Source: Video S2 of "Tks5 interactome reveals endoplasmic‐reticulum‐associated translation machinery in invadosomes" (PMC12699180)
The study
The authors look for molecular components shared by different forms of invadosomes (dynamic actin-based structures that cells use to interact with and degrade extracellular matrix). They pull down the invadosome scaffold protein Tks5, identify its partners by mass spectrometry, and test candidates by imaging and by inhibiting or depleting them in mouse fibroblasts and human carcinoma cells.

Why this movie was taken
It belongs to live imaging of the endoplasmic reticulum (ER) and actin in cells that form rosettes, the largest invadosome type. Cells are NIH-3T3-Src, mouse fibroblasts expressing constitutively active Src; no drug treatment is mentioned for this movie. Red: lifeact-mRuby, labelling F-actin, including the rosettes. White: KDEL-GFP, labelling the ER. Single merged panel, spinning-disk microscopy at 37 °C in glass-bottom dishes. The methods give one image every 2 min for 4 h for live imaging in general; this file has 51 frames and no printed clock or scale bar, so its exact timing and scale are unsure.

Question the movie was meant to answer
How does the distribution of the ER relate, in space and time, to the actin rosettes?

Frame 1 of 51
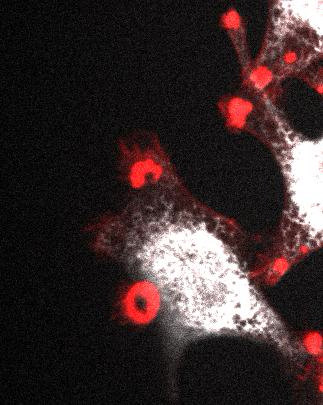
These fibroblasts carry constitutively active Src, which in other work phosphorylates Tks5 and cortactin and drives Arp2/3-dependent actin assembly into invadosomes. In Src-transformed fibroblasts, individual actin-rich units gather into rosettes, rings on the ventral membrane that turn over within minutes to hours, expand outward and deliver proteases such as MT1-MMP to the matrix. The ER, a continuous network spread along microtubules, makes secretory and membrane proteins, stores calcium and contacts the plasma membrane. The movie asks whether this network is excluded from rosettes, surrounds them or enters them as they grow and dissolve.

At the start, the central cell holds several assembly states at once. Lifeact marks one closed ring beside the cell body and one crescent near the tip of a protrusion, open toward the cell body; the crescent could be a ring still forming or one breaking up. Neighbouring cells carry compact clusters, probably younger or smaller invadosomes. KDEL-GFP is densest in the thick cell body and thins into a mesh that reaches toward the crescent, while the closed ring's centre shows little ER. The haze between that ring and the cell body is probably ER above the focal plane, so thin ER there could be missed.

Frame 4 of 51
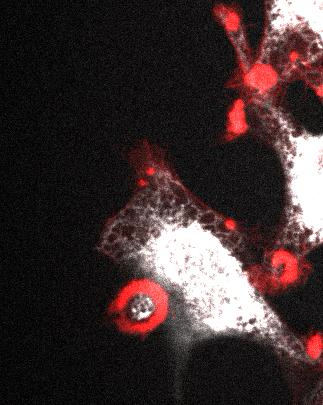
The rosette beside the cell body is expanding, and ER is filling the space it encloses. As the F-actin ring widens, its nearly empty centre gains faint KDEL-GFP, then a patch, then a bright mesh, while the actin belt stays largely free of ER tubules. Dense branched actin probably excludes ER tubules, and clearing of the centre makes room for them. No bridge crosses the belt in this plane, so the ER probably enters from above; in fixed NIH-3T3-Src cells, orthogonal views show an ER extension reaching the rosette centre from the top (PMC5966458). A small focus shift could add to the signal, but the stepwise filling alongside ring growth favours real entry.

The crescent in the protrusion was breaking up: it thins and leaves two puncta as the ER mesh moves up to them, consistent with actin loss freeing space. In the right-hand neighbour's process, a compact cluster opens into a ring with only weak ER signal inside, supporting the idea that such clusters can be young rosettes. A new actin punctum also forms and persists at the central cell's edge.

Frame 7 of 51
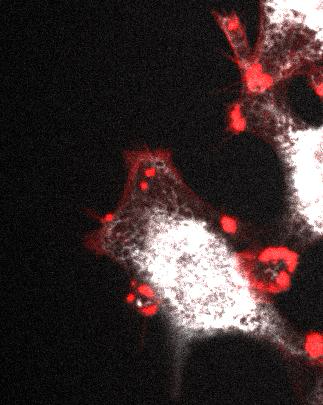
The rosette beside the cell body passes its peak and breaks up, and its ER declines first. The enclosed KDEL-GFP area falls by about 60% in one frame while the F-actin belt is still gaining signal and its cavity is narrowing; only then does the ring contract, break on the side away from the cell body and lose about 80% of its F-actin, leaving a few clumps around a small bright remnant of ER. The early ER loss probably reflects compression by the thickening belt or withdrawal out of the plane. Whether losing ER helped destabilise the belt cannot be told from order alone. Retraction of this cell margin may contribute: the remnants end up closer to the cell body, trailing a thin actin strand. Actin assembly has probably fallen below depolymerisation there.

The opposite phase runs in the ring at the tip of the right-hand neighbour's process, which widens into an uneven, partly open belt as ER mesh fills its centre. This second case makes a focus shift a weaker explanation for central ER.

In the protrusion, ER tubules now extend past the two surviving puncta toward the tip, behind a spreading actin edge. The punctum on the cell's edge enlarges, and another appears on the opposite margin.

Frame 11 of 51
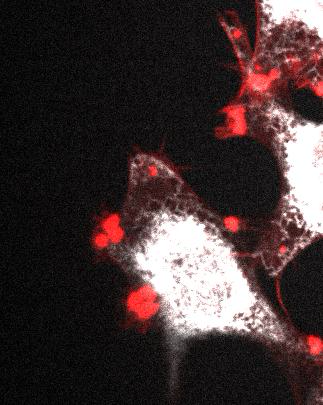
Actin is being redistributed: the right-hand neighbour's rosette collapses within a single frame interval while the central cell's flank sites assemble. The neighbour's wide ring with ER in its centre breaks into fragments and streaks, and a KDEL-GFP mesh continuous with that cell occupies its place. That process then retracts to an ER-rich tip with one punctum and a thin actin strand. Loss of the actin barrier and of adhesion probably allowed both changes.

The first rosette's site recovers instead of disappearing. Its clumps regain F-actin, to about two and a half times their low point, and fuse into a solid cluster, as a brief actin fan spreads from it. The last sliver of enclosed ER dwindles between the clumps until none is visible. Renewed assembly probably displaces this remnant, though most of the ER had already gone during the breakup, and ER above the plane could be missed.

At the nearby margin, one punctum becomes three, which grow and merge as the ER mesh there thins. In the protrusion, one punctum vanishes and the other shrinks, while ER now reaches the thinning actin edge.

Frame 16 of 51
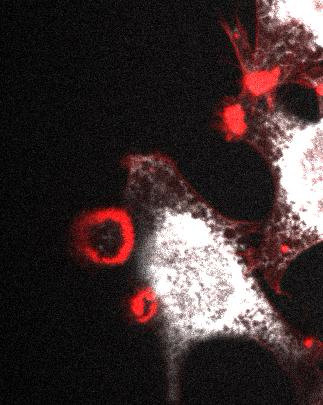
The solid actin clusters on the cell's left flank are hollowing into rosettes, and the larger one admits ER only after its centre opens. The merged puncta at the margin form a C-shaped belt, close into a ring, then widen steadily outward. The belt stays dense toward the cell body and becomes diffuse on its outer side. Its centre is nearly empty at first, then gains faint KDEL-GFP specks, repeating the order seen in the first rosette. Probably actin disassembles inside while new branched actin assembles outside, clearing space for ER. The ER strands that reached this site give way to haze, so any connection probably runs above the plane.

The cluster left by the first rosette reopens too, suggesting a second assembly cycle there, but this ring shrinks and its narrow cavity shows no clear ER. Cavity size or lifetime may therefore limit entry.

The last punctum in the protrusion and the one on the opposite margin fade almost to background; the final frame is also slightly softer, so whether they are gone is unsure. The upper neighbours' clusters become denser, without opening.

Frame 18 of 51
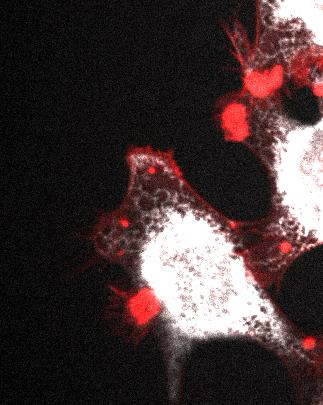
The larger rosette dissolves, and ER mesh takes over its site. Its F-actin belt first opens on the side away from the protrusion, while faint ER persists inside. One frame later only two puncta remain, and KDEL-GFP tubules run from the cell body across the former belt to a thin actin-lined margin. Actin disassembly has probably outpaced assembly, removing the barrier to ER. Here the enclosed ER does not shrink before the belt breaks, so the squeezing in the first rosette is not a fixed step. The sharper mesh where there was haze may partly reflect the margin flattening or a focus shift, but the mesh also crosses space the belt had occupied.

The smaller rosette does the reverse: its cavity narrows to a slit, then fills with F-actin as spikes fan outward. It closes without visible ER entry, which fits a cavity too small or short-lived.

Puncta return both in the protrusion, beside ER loops, and on the opposite margin, at the sites where they had faded, so these sites were not lost. In the upper neighbour, an actin arc appears beside ER mesh and spreads within one frame into a diffuse lobe around it.

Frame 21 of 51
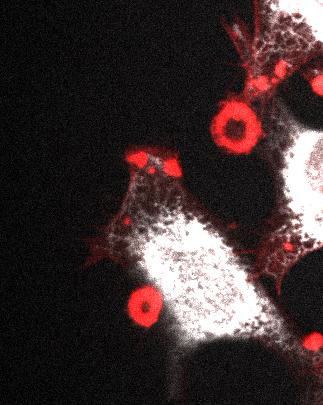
Solid actin clusters are reopening into rosettes, and their new cavities are still almost free of ER. In the right-hand neighbour, the compact cluster notches on its outer side as a spiky F-actin fan spreads away from its cell body. The fan then consolidates into a belt, and the C closes into a symmetrical, wider ring. This cavity therefore seems to form partly because new actin assembles around a space, not only by loss of actin from the cluster's core. KDEL-GFP there is at most a faint trace, consistent with ER entry lagging behind opening.

On the central cell's left flank, the closed rosette loses its spikes and reopens into a small round ring, again without visible ER, so its closure was a pause rather than its end.

The upper neighbour's cluster thins to a U, then breaks into puncta beside ER mesh; the diffuse ring nearby is gone within one frame. At the protrusion's tip, two actin clusters grow at the corners while ER persists between them.

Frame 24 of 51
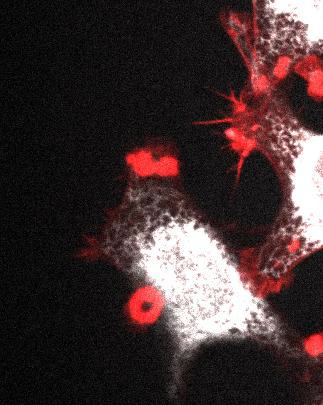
The right-hand neighbour's rosette collapses before ER visibly fills its cavity. Its belt first stretches and sends out a diffuse actin lobe; then the ring narrows and opens where that lobe spreads into a fan, and one frame later only clumps and spikes remain. Assembly was probably redirected into protrusion as the belt failed. One spike lies where the fan had been and may be a retraction fibre, but another reaches beyond the former ring and looks more like a filopodium. KDEL-GFP mesh sharpens just behind the remnants, toward the cell body, so ER entry is not required for a rosette to open or disassemble.

At the central cell's protrusion tip, the two actin clusters enlarge and fuse, and the ER strand between them disappears while the mesh behind persists. This again fits displacement by dense actin, though ER above the plane could be missed. The punctum farther back dissolves. The left-flank ring persists with a small, apparently ER-free cavity, while a ruffle-like actin fringe spreads ahead of ER in the neighbour's lower process.

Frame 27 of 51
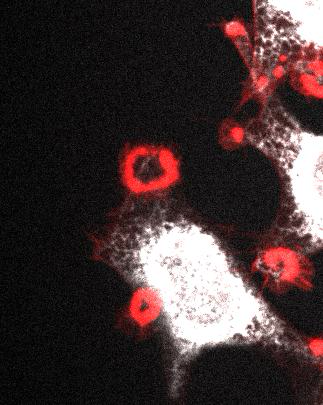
Actin redistribution at the protrusion tip turns the fused cluster into a rosette, and lasting ER appears only once the belt is closing. A KDEL-GFP trace flickers at the mouth of the deepening notch on the cluster's outer side, but is gone when lifeact outlines a U with a diffuse outer fringe. Fine ER strands then show inside the closed belt, as the cavity nearly doubles in area. The early trace may be a leftover of the ER strand that had run between the two clusters; no ER bridge to the cell body is visible in this plane, so the later strands could have come from above.

In the neighbour's lower process, the ruffle withdraws, leaving fibres, while a new actin cluster condenses and opens. ER mesh lies in its open side, nearest an ER strand that had extended along the process, suggesting lateral access before the belt seals.

The collapsed rosette reduces to one punctum, then a diffuse actin lobe forms around it. Its spikes fade, one left detached from the cell, as expected of retraction fibres. The left-flank ring narrows without clear ER, again fitting a cavity-size limit.

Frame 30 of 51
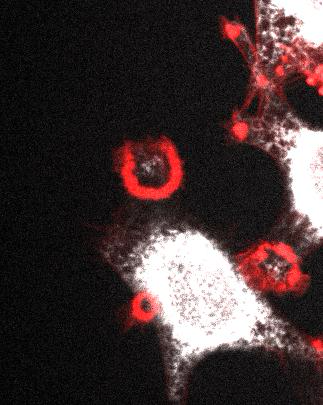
ER that was at the open side of the neighbour's lower rosette is now enclosed as its F-actin belt seals, supporting lateral access. The KDEL-GFP patch first stays on the side that had been open, then spreads through the cavity as the ring widens. By the end the belt is thinner and beaded with a ragged inner edge, and diffuse actin spreads toward the central cell, so the belt is probably starting to break up.

At the protrusion tip, the rosette also enlarges and its central ER strengthens from fine strands to a speckled patch. Its outer side then becomes diffuse and opens into a U, while the belt facing the cell body stays dense. Other rosettes here opened on that side too, perhaps because actin there is remodelled into protrusion. ER between ring and cell body fades to haze, so any link probably lies above the plane.

The left-flank ring shrinks, still without clear ER. The upper neighbour's ring fragments into puncta, and the right-hand neighbour's actin lobe briefly sharpens into a point, then withdraws.

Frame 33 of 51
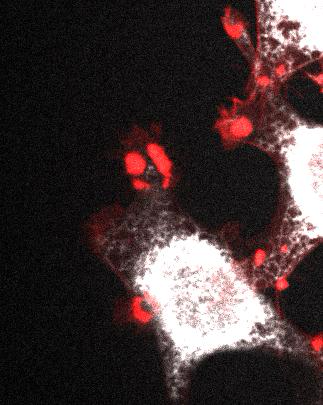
Both large rosettes disassemble, and ER mesh moves in as their F-actin belts fail. The neighbour's lower belt breaks first on the side facing its own cell body, and the enclosed ER immediately becomes continuous with that cell's network. Three puncta then remain, with tubules running between them. As the belt dissolves, a diffuse actin wave sweeps outward, overlaps the central cell's body, then fades; it is probably a brief protrusion of the neighbour passing under or over that cell.

The protrusion-tip rosette fans actin outward while its belt contracts, splits on the cell-body side too, and falls into thick clumps. Its ER shrinks between them, as in the first rosette, while mesh from the cell body reaches the new gap. Sharper mesh there could partly reflect flattening into the focal plane.

The left-flank ring opens toward the cell body, with no clear ER entry. The right-hand neighbour's cluster enlarges with a ragged actin fringe, and a diffuse actin edge spreads ahead of ER on the central cell's shoulder.

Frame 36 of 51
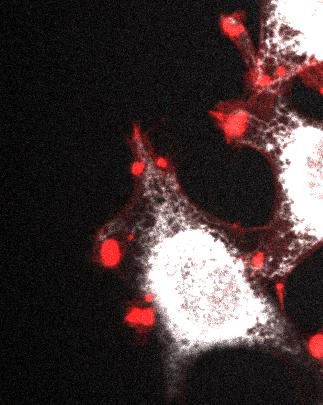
The protrusion-tip rosette finishes dissolving while a new actin cluster assembles on the central cell's shoulder, and the ER responds in opposite ways. At the tip, the clumps shrink to two puncta. KDEL-GFP mesh from the cell body then passes between them into the narrowing tip, so what remained of the enclosed ER rejoins the network, unlike the first rosette, where actin regrew over the last of it. Thin actin fibres that briefly radiate from the tip are probably retraction fibres, left as the spread margin withdraws. The margins then curve inward between remaining actin-rich sites, suggesting tension and lost adhesion.

On the shoulder, the diffuse actin edge gives way to a punctum and then a dense cluster, which enlarges within a few frames as ER mesh around it thins. This again fits displacement by dense actin, although the retracting margin may contribute.

The left-flank ring closes to a slit and becomes an irregular, solid cluster with a small separate punctum, still without clear ER. The right-hand neighbour's cluster sends out filopodium-like spikes, then a pointed lobe.

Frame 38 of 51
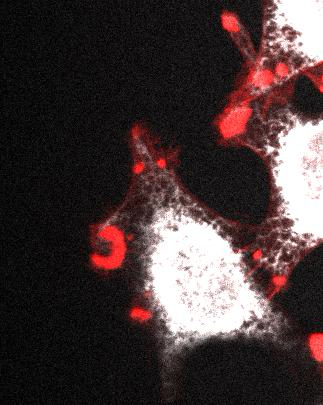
The cluster on the central cell's shoulder turns into a rosette: its F-actin core first notches on the outer side, then widens within one more frame into a thick C, with the dense belt toward the cell body. A weak KDEL-GFP trace, little above the haze, lies in the upper part of the still open cavity. An ER strand along the retracting margin reaches the upper arm of the C, so it is a plausible lateral source, though no continuous link into the cavity is resolved.

On the left flank, the solid cluster loses more than half of its F-actin and its neighbouring punctum fades. After repeated opening and closing, disassembly now dominates there, and no ER mesh has yet clearly replaced it.

At the protrusion tip, ER still passes between the two puncta, while a weak actin fringe returns around them. The right-hand neighbour withdraws its pointed lobe and its actin cluster enlarges. In its lower process, a punctum shrinks amid dense ER mesh, again pairing actin loss with ER occupancy.

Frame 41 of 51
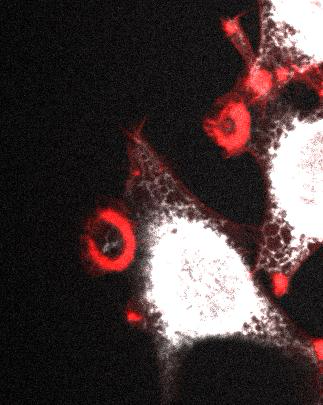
The shoulder rosette seals and expands, and clear ER builds up inside it only after closure. Its C-shaped belt closes around a cavity with no ER above the haze. As the cavity then nearly doubles in area within one frame and keeps widening, a small KDEL-GFP mesh appears and grows into brighter strands. The ER strand along the margin fades meanwhile, and none crosses the belt in this plane. The mesh therefore more probably arrives from above, or spreads from tubules too faint to see here, than enters from the side. The belt stays dense toward the cell body but thins on its outer side, where earlier rosettes began to open.

The right-hand neighbour's cluster first spreads a diffuse actin lobe outward, which then gives way to a thick belt around a narrow cavity with at most a trace of ER. This again suggests that new actin assembly can enclose a space.

At the protrusion tip, one punctum nearly vanishes and the other shrinks; ER mesh occupies the space between them as the margin withdraws, leaving thin spikes. The left-flank cluster dwindles further, apart from a brief rebound. In the neighbour's lower process, one punctum dissolves while another enlarges.

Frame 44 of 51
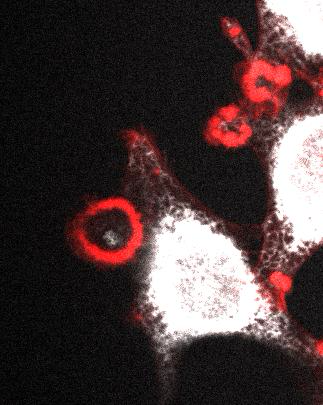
The shoulder rosette keeps expanding, and its ER grows about as fast but stays in one place. While the cavity enclosed by the F-actin belt increases about 1.8-fold, the KDEL-GFP strands roughly double in signal and gather into one compact, brighter patch, just off centre on the side away from the protrusion. The patch still covers only about a tenth of the cavity. Open space is therefore not enough to spread ER through a rosette; the patch may be anchored, or fed from above at one spot.

The right-hand neighbour's rosette gains a curved ER strand within one frame, as its cavity roughly triples to several times the size the left-flank ring ever reached. This fits a cavity-size limit, although an earlier, wider ring of the same neighbour stayed nearly empty, so size alone does not decide entry. The ring then opens on its outer side and contracts into thick lobes with ER still between them.

The upper neighbour's solid cluster notches, hollows and joins a smaller cluster as a lobed ring, with little clear ER yet. On the left flank, the cluster finally fades almost completely, and ER mesh lies beside the remnant. At the protrusion tip, a diffuse actin fan spreads and withdraws, with ER close behind; one punctum vanishes while the other persists.

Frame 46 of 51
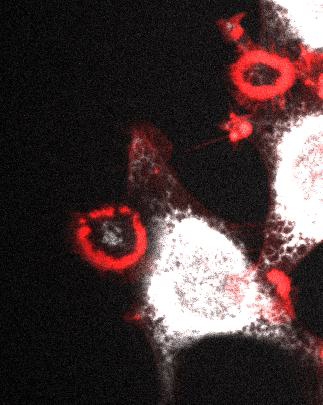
The shoulder rosette passes from expansion into early disassembly, while its enclosed ER keeps growing as the belt weakens. Lifeact thins first on the outer side, then breaks into short segments toward the protrusion, while the belt nearest the cell body stays continuous. The compact KDEL-GFP patch extends into a larger, central mesh, gaining over half again in signal while the cavity widens by only a tenth. The belt therefore starts to fail without any fall in its ER. No ER bridge through the gaps is visible yet, which fits supply from above or extension of ER already inside.

The upper neighbour's lobed ring rounds up within one frame and widens, and faint ER strands appear in the enlarged cavity, the same order as in the first rosette.

The right-hand neighbour's lobes instead collapse into a clump around shrinking ER. KDEL-GFP signal also overlaps the densest clumps, so exclusion may not be complete there, unless very bright lifeact bleeds into that channel. A thin actin fibre lengthens beyond the former ring, so it is probably a filopodium.

In that neighbour's lower process, actin again spreads over or under the central cell, as when its rosette dissolved, but this time beside a persistent dense cluster.

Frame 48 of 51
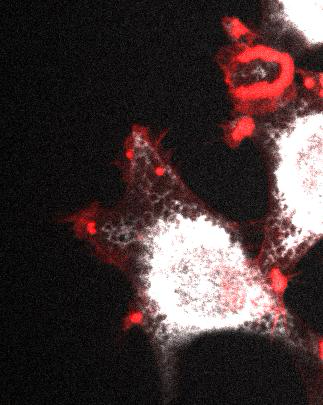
The shoulder rosette disassembles within two frame intervals, and its enclosed ER joins the cell's network. The belt facing the cell body, continuous until now, disappears first along with the outer arc, leaving thick clumps and a separate punctum. KDEL-GFP mesh already reaches toward the cell body there. One frame later a single punctum remains, at a pointed margin with diffuse actin, and ER tubules run from the former cavity into the cell body. The ER neither shrinks away nor is squeezed out, unlike in the first rosette, so its fate probably depends on whether remaining actin closes in on it.

The upper neighbour's rosette widens, its ER strengthens, then its outer side turns thin and diffuse while the opposite belt stays dense, the same polarity as before. The right-hand neighbour's clump compacts, leaving only a trace of ER at its edge.

On the left flank, the nearly vanished cluster regrows as a punctum, so that site can still reassemble. In the protrusion, the actin fan gives way to spikes, and one punctum enlarges and another appears, with ER mesh between them.

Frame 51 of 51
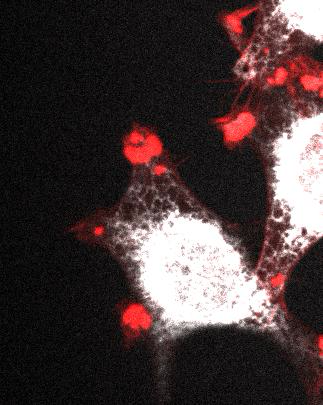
The upper neighbour's rosette collapses and its enclosed ER rejoins that cell's network, while the central cell rebuilds rosettes elsewhere. The belt opens on its outer side first, with ER mesh filling the gap; one frame later a clump and small fragments remain, and KDEL-GFP runs continuously into the cell body. The ER-rich margin then withdraws, leaving thin actin fibres, probably retraction fibres. As on the shoulder, this ER is released rather than squeezed out.

At the protrusion tip, several actin clusters appear around an ER strand, fuse, and open a small, apparently ER-free cavity. ER now stops at the cluster's base, again fitting displacement by dense actin. The left-flank punctum regrows into a large notched cluster, so that site is reused.

The right-hand neighbour's clump shows its ER trace more clearly as actin fans out, then loses it as it compacts. Across the movie, ER is largely excluded from dense actin but often occupies rosette centres and reclaims dissolved sites; cause and effect remain untested here.

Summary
Src-transformed fibroblasts continually build, open and dismantle F-actin rosettes, and their ER network rearranges around them. If frames are 2 min apart (unconfirmed), the movie covers about 100 min. Compact actin clusters hollow or notch into rings, probably as branched actin assembles outside and disassembles inside. The flank rosette present at the start widened and filled with ER by frame 4 (~6 min). Its ER dropped by about 60% at frame 5, its F-actin then fell by about 80% by frame 7, and actin regrew into a solid, ER-free cluster by frame 11 (~20 min). A second rosette gained faint ER by frame 16 (~30 min) and dissolved by 18. The protrusion-tip rosette held ER at 27–30 (~52–58 min) and was breaking apart by 33; the shoulder rosette formed around frame 38, gained ER through 46 (~90 min) and was gone by 48. At dissolved sites, ER usually moved in or rejoined the cell's network. By frame 51, actin had reassembled at the tip and left flank, largely without ER.

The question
The movie answers this partly. In space, ER is sparse in dense actin belts and solid clusters, but often occupies the centre of large rosettes (frames 4, 30, 44). In time, clear ER usually appears as a closed cavity widens (3, 27, 40, 42); in the neighbour's lower process it was already in the open side before the belt sealed (27). It usually reclaims the site as actin dissolves (18, 36, 48, 51). The left-flank ring's small cavity never showed clear ER, yet one wide ring also stayed nearly empty (22), so size matters but does not decide.

Does ER loss precede collapse? Once it did: the first rosette lost ER one frame before it lost actin. The tip and shoulder rosettes began to break while their ER was steady or rising (30–32, 44–46), and the left-flank ring stayed closed from about frame 20 to 31 without clear ER. Visible ER is thus neither sufficient for stability nor always needed for it here. Earlier work in NIH-3T3-Src cells found ER reaching rosette centres from above and active translation at rosettes (PMC5966458), so central ER could supply local protein synthesis. The study's companion movies are captioned as ER maintaining a rosette and ER loss leading to collapse; in the collapse movie, however, the belt already fragments while ER remains inside. This plane cannot show the link from above, and without perturbation this movie cannot establish cause.

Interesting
1. Several belts stay dense toward the cell body and thin or open on the outer side (16, 30, 46). Actin there may be redirected into protrusion or carry different tension; in rosettes preparing to divide, myosin light chain and actin spikes are polarised to the convex side (PMC5765046). I am moderately sure of the pattern, but the neighbour's lower rosette opened toward its own body (31). Test by imaging Arp2/3, myosin II and traction forces.

2. The left-flank site reassembles after repeated closure and near-disappearance (11–51), and two puncta also return where they had faded (16–18). A persistent scaffold or matrix patch may mark such sites. I am fairly sure of reuse, unsure of the cause; chance recurrence at a favoured margin is possible. Test by imaging Tks5 and fluorescent matrix together.

3. ER inside the shoulder rosette roughly tripled in signal from frame 41 to 46, yet stayed a central mesh covering under a fifth of the cavity. It may hang from one supply point above: ER between large rosettes and the cell body blurs while ER in a neighbouring cell stays sharp (28–32), as if that region lifts. I am fairly sure of the growth, unsure of the route. Test with three-dimensional imaging, KDEL-GFP photobleaching to measure continuity, and acute Arp2/3 inhibition during collapse.

